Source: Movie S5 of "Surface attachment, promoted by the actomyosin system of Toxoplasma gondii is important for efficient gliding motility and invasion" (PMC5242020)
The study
The authors compare T. gondii mutants lacking core parts of the parasite's actomyosin system (actin ACT1, myosin A, myosin light chain MLC1) to ask what this system does in gliding motility and host cell invasion. Gliding is the parasite's way of moving over a surface.

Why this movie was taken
It belongs to a set of 2D motility recordings of control, mlc1 and act1 conditional knockout tachyzoites, used to track path and speed. Here an act1 conditional knockout is filmed; rapamycin triggers DiCre excision of act1, and correct excision switches on YFP. The bright signal (FITC channel, shown in grey) is YFP, marking a knockout parasite. Freshly egressed parasites were placed on an FBS-coated glass-bottom dish without host cells. Single panel, widefield DeltaVision Core, 20× objective, one frame per second, 111 frames; printed clock in min:s, 00:00 to 01:50. A scale bar is drawn; its length is not given for the movie (10 µm in the matching figure).

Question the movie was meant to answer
Does a parasite with act1 excised change position or orientation on the surface, and if so, along what path and how fast?

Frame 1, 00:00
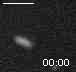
A *Toxoplasma* tachyzoite lies on the serum-coated glass with no host cell to invade, so any travel must come from its own grip and force, or from passive drift. In the standard model from other work, the parasite secretes adhesins from apical micronemes. These bind the surface and couple to short actin filaments beneath the plasma membrane. Myosin A, with its light chain MLC1, is anchored on the inner membrane complex and drives actin and adhesins rearward, pushing the cell forward. Wild-type tachyzoites glide in circles or helices at roughly one to a few micrometres per second, so one frame per second should resolve such movement.

This parasite has lost *act1*: its YFP signal reports DiCre excision. YFP does not measure how much ACT1 protein remains, so the test is whether the cell can still move with its actin gene gone.

The YFP fills an elongated body, about 6–7 µm long if the bar is 10 µm, as expected for an intact tachyzoite lying along the glass rather than standing on one end. Its long axis gives a reference for later turning, but the blurred outline does not reveal which end is apical. A second YFP-positive object, probably another knockout, is cut off by the edge of the field. One frame cannot show whether either is firmly attached or already moving.

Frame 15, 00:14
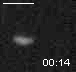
The *act1*-knockout parasite turns but does not glide. One end stays nearly in place while the other swings, as if the parasite were tethered near a single adhesion point. The free end first dips slowly, by about 10° up to 00:10. It then sweeps back the other way, turning the long axis by nearly 30° in four seconds, about half of it between 00:11 and 00:12. Over the whole 14 s the body centre shifts by only about 0.5 µm, whereas a gliding wild-type cell would typically travel a body length or more.

The parasite also reverses its bow as it swings back. At 00:10–00:11 the crescent is hollow on one side; by 00:13–00:14 it is hollow on the other. A tachyzoite's curvature is built into its cortex, so the cell has probably rolled onto its other side, although active flexing is possible. In helical gliding a wild-type tachyzoite likewise rolls 180° about its long axis and then flips back onto its left side (PMC3906025).

The reversal of the swing argues against a steady current as the only cause, though fluctuating flow could still push a cell held at one end. Pivoting and rolling therefore do not show that a motor is working. They do suggest that this cell keeps some surface contact without turning it into forward travel.

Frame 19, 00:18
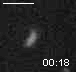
The *act1* knockout now begins to travel. From 00:14 to 00:16 the parasite stays almost in place, its bow already hollow on the side toward which it will turn. Within the next two seconds its centre moves about 2.7 µm (taking the bar as 10 µm) and its long axis swings by roughly 60°, around a tight arc. Both ends shift by several micrometres, so this is no longer a pivot around a fixed tether. Travel starts about three seconds after the bow reversed, so settling onto the right side may be what allowed it; one start cannot establish that.

At about 1.4 µm/s, the burst falls within the range of wild-type circular gliding, and its curved, end-first path looks like a glide. Residual ACT1 could still drive it, or an actin-independent force could. Alternatively, release of the adhesion could let bending or fluid carry the cell. Continued travel along the arc would favour gliding. The second YFP-positive object, which had slipped out of view around 00:13, is back at the field's edge and holds its place along it while this cell leaves, which argues against a strong shared current.

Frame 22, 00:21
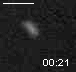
The *act1* knockout keeps travelling, and it moves like a glider. The parasite advances about 1.1–1.3 µm each second (bar taken as 10 µm), for roughly 3.4 µm net in 3 s, while its long axis turns steadily by about 70°. The same end stays in front and the centre moves broadly along the body axis, tracing an arc of roughly 3 µm radius. This sustained, lengthwise travel favours gliding over a brief release or passive drift, and suggests that the leading end is apical.

The turn is counterclockwise as displayed, the usual sense of circular gliding, in which a tachyzoite lies on its side (PMC3906025). Chirality there probably reflects the cell's asymmetric crescent and spiral microtubule cortex, which should persist without actin. The second parasite leaves the field by 00:20, having shifted little along the edge while this one covered micrometres; cut off as it is, it gives no sign of a current carrying both.

Something therefore still delivers directed force: perhaps residual ACT1 working with MyoA, or an actin-independent mechanism. Motion alone cannot separate these.

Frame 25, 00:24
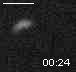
The *act1* knockout keeps gliding in a circle, so its propulsion is sustained rather than a single lurch. The parasite moves just over 1 µm in each second (bar taken as 10 µm), roughly 3 µm net, with the same end leading. Its long axis turns by another 70° or so in the same counterclockwise sense. Since 00:16 it has turned through a little over half a circle, and the arc keeps a radius near 3 µm.

Heading and body axis rotate together, which a uniform current would not produce; a local eddy is possible but less likely. By 00:24 the body is bowed, concave toward the inside of the turn, as in the crescent-shaped tachyzoites that circle in wild type.

Such steady progress probably requires new attachments near the front and release at the rear. Without *act1*, leftover ACT1 could still supply the force, or a mechanism independent of actin could; the path does not distinguish them.

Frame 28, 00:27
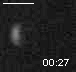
The *act1* knockout is still circling, and its force delivery looks steady. The parasite advances about 1.1 to 1.7 µm in every second (bar taken as 10 µm), roughly 3.8 µm net, without a pause or reversal. The same end leads and the long axis turns a further 70° counterclockwise, for about three-quarters of a circle since 00:16, still on a radius near 3 µm.

The rear moves into ground the body has just occupied, and the cell stays bowed toward the inside of the turn. Such tracking suggests that its grip is being renewed and released as it goes. In wild type, front-secreted adhesins such as MIC2 are carried rearward and shed with the help of the rhomboid protease ROM4; parasites short of ROM4 mostly twirl on their rear ends instead of gliding normally (PMC2858701). That release probably continues here, though no adhesin is labelled. The steady pace does not reveal whether leftover ACT1 or another mechanism supplies the force.

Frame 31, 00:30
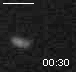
The *act1* knockout keeps gliding as a bowed cell that follows its own curve. The parasite moves about 1.1 µm each second (bar taken as 10 µm), close to 3 µm net, while its axis turns another 75° counterclockwise. That brings it to nearly a full circle since 00:16. The front half points roughly 10–20° further into the turn than the rear half, about as much as when the glide began. The bend is therefore a lasting feature of the gliding cell rather than a fresh steering stroke each time.

This order, with the rear passing along the curve the front has taken, fits a fixed crescent drawn over attached ground, and it further weakens passive drift. The roughly 2.6 µm radius resembles earlier stretches, as expected if the cell's curvature sets the path. Losing the *act1* gene has therefore not stopped this cell from coordinating grip and force. Residual ACT1 remains possible; staining for the protein or adding an actin inhibitor would test that, but the path cannot.

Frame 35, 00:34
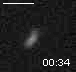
The *act1* knockout has now completed its first full turn, at about 00:31, and started a second, so whatever drives it works through a repeating cycle of grip and release. The parasite moves close to 1 µm each second (bar taken as 10 µm), close to 4 µm net. Its axis turns another 75° or so counterclockwise, again fitting a radius near 3 µm. The first lap took about 15 s.

The cell stays a crescent, hollow toward the inside of the turn, with a bend like that of the previous stretch. The leading end was called apical from its direction of travel; the blurred YFP shows no dependable taper that would confirm it. Steady curvature and steady turning suggest that the cortex sets the heading while adhesion and force keep the cell moving along it. A store of residual ACT1 could probably still sustain this, so continued circling does not establish actin-independent force.

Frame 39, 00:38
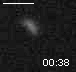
The *act1* knockout is well into its second circle, and its drive shows no sign of running down. The parasite advances about 1.0–1.2 µm each second (bar taken as 10 µm), a little over 4 µm net, so the slightly shorter steps before 00:34 were not the start of a slowdown. Its axis turns another 75° or so counterclockwise on a radius near 3–3.5 µm, with the same end leading.

The cell keeps its bow, hollow toward the inside of the turn, so it is probably still lying on the same side. The YFP signal is fainter and broader by 00:38, more likely from slight defocus than from reporter loss; part of the cell may be tilting off the glass.

If leftover ACT1 supplies the force, even a small pool could probably last, because subunits from disassembled filaments can be reused. Persistence over 20 s or so therefore does not rule out actin.

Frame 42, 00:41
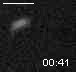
The *act1* knockout continues its second circle without losing its hold, bringing it to about one and a half turns since 00:16. The parasite advances about 1.1–1.5 µm each second (bar taken as 10 µm), roughly 3.6 µm net, while its axis turns another 70° or so counterclockwise on a radius near 3 µm. The crescent keeps about the same bend throughout.

The YFP outline is brighter and more compact by 00:41, so the earlier fading was probably a change in focus or tilt. If the cell did tilt, it kept moving, so the remaining contact was enough for traction.

Besides residual ACT1, one candidate suggested in other work is rearward membrane flow, fed by secretion and balanced by membrane uptake. In *Toxoplasma* with disrupted actin, fewer beads bind the surface, but bound ones still travel rearward at a similar speed (PMC6611640). Strong attachment and force appear to need the motor, so flow alone may not suffice. This movie cannot test either.

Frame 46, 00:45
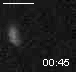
The *act1* knockout holds the same circular glide for a further quarter turn, reaching about one and three-quarter turns since 00:16, or roughly 16 s per circle. The parasite covers about 1.0–1.3 µm each second (bar taken as 10 µm), a little over 4 µm net. Its axis turns 80° or so counterclockwise on a radius near 3 µm, and its bow stays hollow toward the inside of the turn.

Neither the sense of turning nor the side of the bow has reversed since gliding began. In wild type, helical gliding requires the crescent-shaped cell to roll 180° about its long axis, whereas circling keeps one side against the surface (PMC3906025). This parasite is therefore probably holding the same side down. The YFP is fainter and broader at 00:45, probably because of slight tilt or defocus, as at 00:38. The steady path still cannot distinguish residual ACT1 from actin-independent force.

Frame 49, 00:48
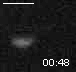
The *act1* knockout brings its second circle to a close, so it is still converting force into travel without noticeable slipping. The parasite advances about 1.0–1.4 µm each second (bar taken as 10 µm), roughly 3.5 µm net, while its axis turns another 75–80° counterclockwise on a radius near 3 µm. The second lap took about 17 s, against 15 s for the first. The body remains a crescent, concave toward the inside of the turn, seen most plainly at 00:47.

A cell with weak grip might skid sideways or spin in place; this one follows its front, suggesting that enough adhesions hold along its length. An alternative to the motor-only view is that actin helps mainly to form or strengthen surface attachment. Losing *act1* could then make gliding rarer without slowing a cell that has secured a hold. One parasite cannot test that, and residual ACT1 remains possible.

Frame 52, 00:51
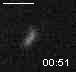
The *act1* knockout has finished its second circle and entered a third, with its drive still nearly undiminished. The parasite advances about 0.9–1.1 µm each second (bar taken as 10 µm), roughly 3 µm net, while its axis turns another 60° or so counterclockwise on a radius near 3 µm. The leading end still points slightly into the turn, as the fixed bow would have it, so the cell has not changed how it steers.

Such persistence implies that fresh adhesins are probably still being supplied. In other work, serum albumin stimulates microneme secretion through the cGMP-dependent kinase PKG (cited in PMC6532924), so the serum coating may help to sustain this cell. That pathway would maintain attachment without identifying the force: residual ACT1 and an actin-independent mechanism both remain possible.

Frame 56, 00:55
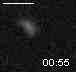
The *act1* knockout glides on, about a third of the way into its third circle. The parasite covers about 0.8 µm in each of the first two seconds (bar taken as 10 µm), then about 1.0 and 1.3 µm, for 3.6 µm net, while its axis turns another 70–75° counterclockwise on a radius near 3 µm. The slower steps are followed by faster ones, so any hesitation was brief, and the difference is close to the blur. The bow keeps its side and its depth.

The YFP is fainter and broader at 00:54–00:55, as about one lap earlier at 00:38, so focus or tilt again explains it better than reporter loss.

In other work, gliding tachyzoites leave trails containing the surface protein SAG1 (PMC3906025). Any trail is unlabelled here, but roughly retracing its earlier circle has not stopped this cell. Whether residual ACT1 supplies the force remains open.

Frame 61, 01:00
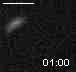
The *act1* knockout keeps circling without a pause and is now past the middle of its third turn, about two and a half turns since 00:16. The parasite advances about 0.8–1.2 µm each second (bar taken as 10 µm). It covers roughly 4.5 µm net while its axis turns a little over 80° counterclockwise, on a radius near 3.5 µm. Its pace, about 1.0 µm/s, is slightly below that of the first two laps.

The body remains a crescent hollow toward the inside of the turn.

The contrast with the first 16 s is informative: this cell swung about one end and reversed its bow, then began gliding abruptly and has not stalled since. That pattern suggests that starting a glide, probably by securing a suitable grip on the right side of the body, was harder than maintaining one. It would fit actin helping attachment. Yet the study's recording of a circling parasite with actin intact also idles first and reverses its bow before it glides, so a hesitant start is not particular to the knockout. Residual ACT1 is still not excluded.

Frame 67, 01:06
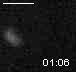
The *act1* knockout keeps gliding round its third circle, now nearly complete, although a little more slowly. The parasite covers about 0.6–1.3 µm each second (bar taken as 10 µm), about 4.5 µm net over 6 s, while its axis turns almost 100° counterclockwise. Its pace averages about 0.9 µm/s, against 1.1–1.2 µm/s in the first two laps, yet its axis turns as fast as in the preceding stretch. The arc still fits a radius near 3 µm, so the cell holds its curve while the drive weakens.

The slowest step falls at 01:02–01:03, and the YFP dims and broadens from then, probably from defocus or tilt, which makes that step uncertain. The bow remains hollow toward the inside of the turn.

Residual ACT1 would be diluted at each division after excision, so the time since rapamycin matters. In earlier work ACT1 was undetectable by about 72 h, and residual circling was the same at 48 h, when some protein remained (PMC3954763). The delay used for this cell would help to judge that explanation.

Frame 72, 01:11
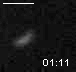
The *act1* knockout closes its third circle, at about 01:09, and keeps moving at its reduced pace. The parasite moves about 0.7–0.8 µm in each of the first three seconds (bar taken as 10 µm), then about 1.1 µm in each of the last two, for about 4 µm net. Its axis turns nearly 80° more counterclockwise on a radius near 3 µm. The third lap took about 21 s, after roughly 15 s and 17 s for the first two, so the drive or the grip is weakening lap by lap.

The YFP is broad through most of this stretch and somewhat sharper by 01:11. The parasite may have been tilted partly off the glass and be settling back, with fuller contact giving better traction. The change in focus could also shift its apparent centre, so the link between sharpness and pace is weak.

Such fluctuation would suit a drive limited by grip. It still cannot show whether residual ACT1 supplies the force.

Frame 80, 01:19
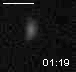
The *act1* knockout is still gliding round its circle, but at roughly half its earlier pace. The parasite covers about 0.9 µm in the first second (bar taken as 10 µm), then averages just under 0.5 µm per second. By 01:18–01:19 its centre barely advances. Over 8 s it makes a little under 4 µm net and turns only about 50° counterclockwise, where the preceding 5 s gave nearly 80°. The slowing over the last lap has therefore become a failure of travel.

The front still leads, but the arc has opened to a radius of about 4–4.5 µm. Travel has slowed and turning has slowed even more, so the cell follows a flatter curve as it runs down. The bow still lies toward the inside of the turn and looks slightly shallower than in the first laps, which would fit curvature shaping the path, though the blurred outline could hide bend. The cell has not slipped back or resumed swinging about one end, so it probably remains attached.

Weaker adhesin secretion, incomplete contact, slower release at the rear or a failing motor could each explain this. Wild-type cells also slow and pause, so it is not evidence that residual ACT1 is running out.

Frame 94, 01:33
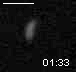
The *act1* knockout has stopped gliding, ending roughly a minute of travel. From 01:19 to 01:33 its centre wanders by only about 0.5 µm (bar taken as 10 µm), little more than the blur, where earlier it would have covered most of a circle. The long axis drifts by only about 10°, clockwise, against the former glide, and neither end moves far. The cell is probably still held to the glass, without a force that carries it forward.

The parasite reverses its bow while it is stopped. Until about 01:24 the crescent is still hollow toward the inside of its old circle; from 01:26 the bend is lost and then builds the other way, and by 01:33 it is as deep as before but opposite. The YFP is broad while this happens and sharp again at 01:33. That sequence fits a cell rolling slowly onto its other side and settling flat, as a wild-type cell does during a helical cycle, although flexing is possible. Better contact has not restored travel.

The motor may have disengaged from the adhesins, or the rear may not be releasing. Wild-type cells also pause, so the stop does not show that residual ACT1 has run out.

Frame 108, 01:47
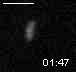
The *act1* knockout remains parked, now about 28 s since it stopped, and it has neither resumed its circle nor drifted off. Over these 14 s its centre stays within about 0.5 µm (bar taken as 10 µm), close to the blur, and its long axis holds to within about 3°, where at its former pace it would have covered most of a turn. A loose cell would probably wander more, so this one is likely still stuck to the serum coating. The fault therefore looks more like missing force or failed release than lost grip.

The parasite keeps the reversed bow throughout. The crescent is deepest around 01:36 to 01:42 and slightly flatter by 01:47. The sharp, slender YFP outline suggests that it now lies flat on the opposite side from the one it glided on. If so, it has contact but the wrong side down for a counterclockwise circle, which could be why it does not restart; this is a guess.

Travel here came as one long bout between two idle periods, so an average over the whole recording would understate gliding speed. Whether residual ACT1 powered that bout stays open.

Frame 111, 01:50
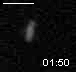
The *act1* knockout is still parked when the recording ends, about half a minute after it stopped. Its centre, length and tilt change no more than the frame-to-frame blur over these 3 s, so the parasite is neither restarting nor drifting off, and it probably remains stuck to the serum coating.

Across the movie, this parasite idled for 16 s, swinging about one end and reversing its bow. It then glided counterclockwise for about a minute through just over three turns of roughly 3 µm radius, slowed, stopped and reversed its bow again. That is about 60 µm of path averaging just under 1 µm/s (bar taken as 10 µm), with early laps at 1.1–1.2 µm/s. The study's circling parasite with actin intact moves at a similar pace. Excising *act1* therefore did not prevent directed gliding in this cell.

One parasite cannot show how often knockouts glide. Nor can YFP tell us whether leftover ACT1 powered the bout; protein measurements at known times after excision, alongside many tracked cells, would be needed to separate that from actin-independent force.

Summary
In the standard model, a tachyzoite glides by binding the surface with adhesins secreted at its front and pulling them rearward with actin and myosin A. Its curved cortex probably shapes the path.

This YFP-positive *act1* knockout first swung about one end without advancing (00:00–00:16), and its crescent reversed its hollow side at 00:11–00:13, probably by rolling over. It then glided counterclockwise as displayed, the same end leading and its bow hollow toward the inside, through just over three circles of roughly 3 µm radius. The laps took about 15, 17 and 21 s. Travel averaged 1.1–1.2 µm/s in the first two laps, about 0.9 µm/s from 01:02 and 0.5 µm/s after 01:11. From about 01:19 the parasite stayed in place; its bow reversed again between 01:24 and 01:33, and it lay almost still until 01:50, probably still attached.

The cell therefore retained directed propulsion after *act1* excision. YFP reports the excised gene, not the ACT1 protein left, so the force could come from residual actin or an actin-independent mechanism. In earlier work ACT1 was undetectable by about 72 h after induction, yet about 10% of knockouts still left trails, mostly half or full circles (PMC3954763). The delay used here is not stated.

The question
Yes: this parasite changed both position and orientation. It turned in place until 00:16, glided in a circle until about 01:19, then stopped. The glide covered roughly 60 µm at just under 1 µm/s, with most early steps at 1.0–1.4 µm/s, taking the bar as 10 µm. Frames from 00:16 to 00:51 show it best; 00:28 and 00:47 catch the bowed body, and 01:19–01:50 show the stop.

The study's circling parasite with actin intact also idles, reverses its bow, circles counterclockwise at about 0.9–1.3 µm/s, and stops. In this pair of recordings the knockout's pace and path are therefore much like the control's. The movie answers the question clearly for path and partly for speed, which depends on the assumed scale and blurred outlines. It cannot give the frequency of gliding among knockouts or establish the motor.

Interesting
1. The parasite's bow reversed about three seconds before it began to glide and again after it stopped. It may have to lie on one side to circle, as wild-type cells do (PMC3906025). The reversals are clear; rolling rather than flexing is a guess, and one start and one stop cannot show cause. Imaging many control and knockout cells in three dimensions would test it.

2. The circle widened from about 2.9 µm to 4 µm or slightly more as pace fell, and the crescent looked slightly flatter. Body curvature may set the path and the drive mainly the speed. Confidence is moderate at best, because defocus also hides bend. Tracking microtubule mutants, and cells on surfaces of graded adhesiveness, would separate the two.

3. The YFP outline broadened repeatedly, most persistently as travel weakened after 01:03 and while the bow reversed. The cell may be tilting, rolling or losing contact, but defocus looks similar, the cell stayed stopped when sharp again, and illumination damage could also slow it. Imaging at different light doses with a contact-sensitive method would help.

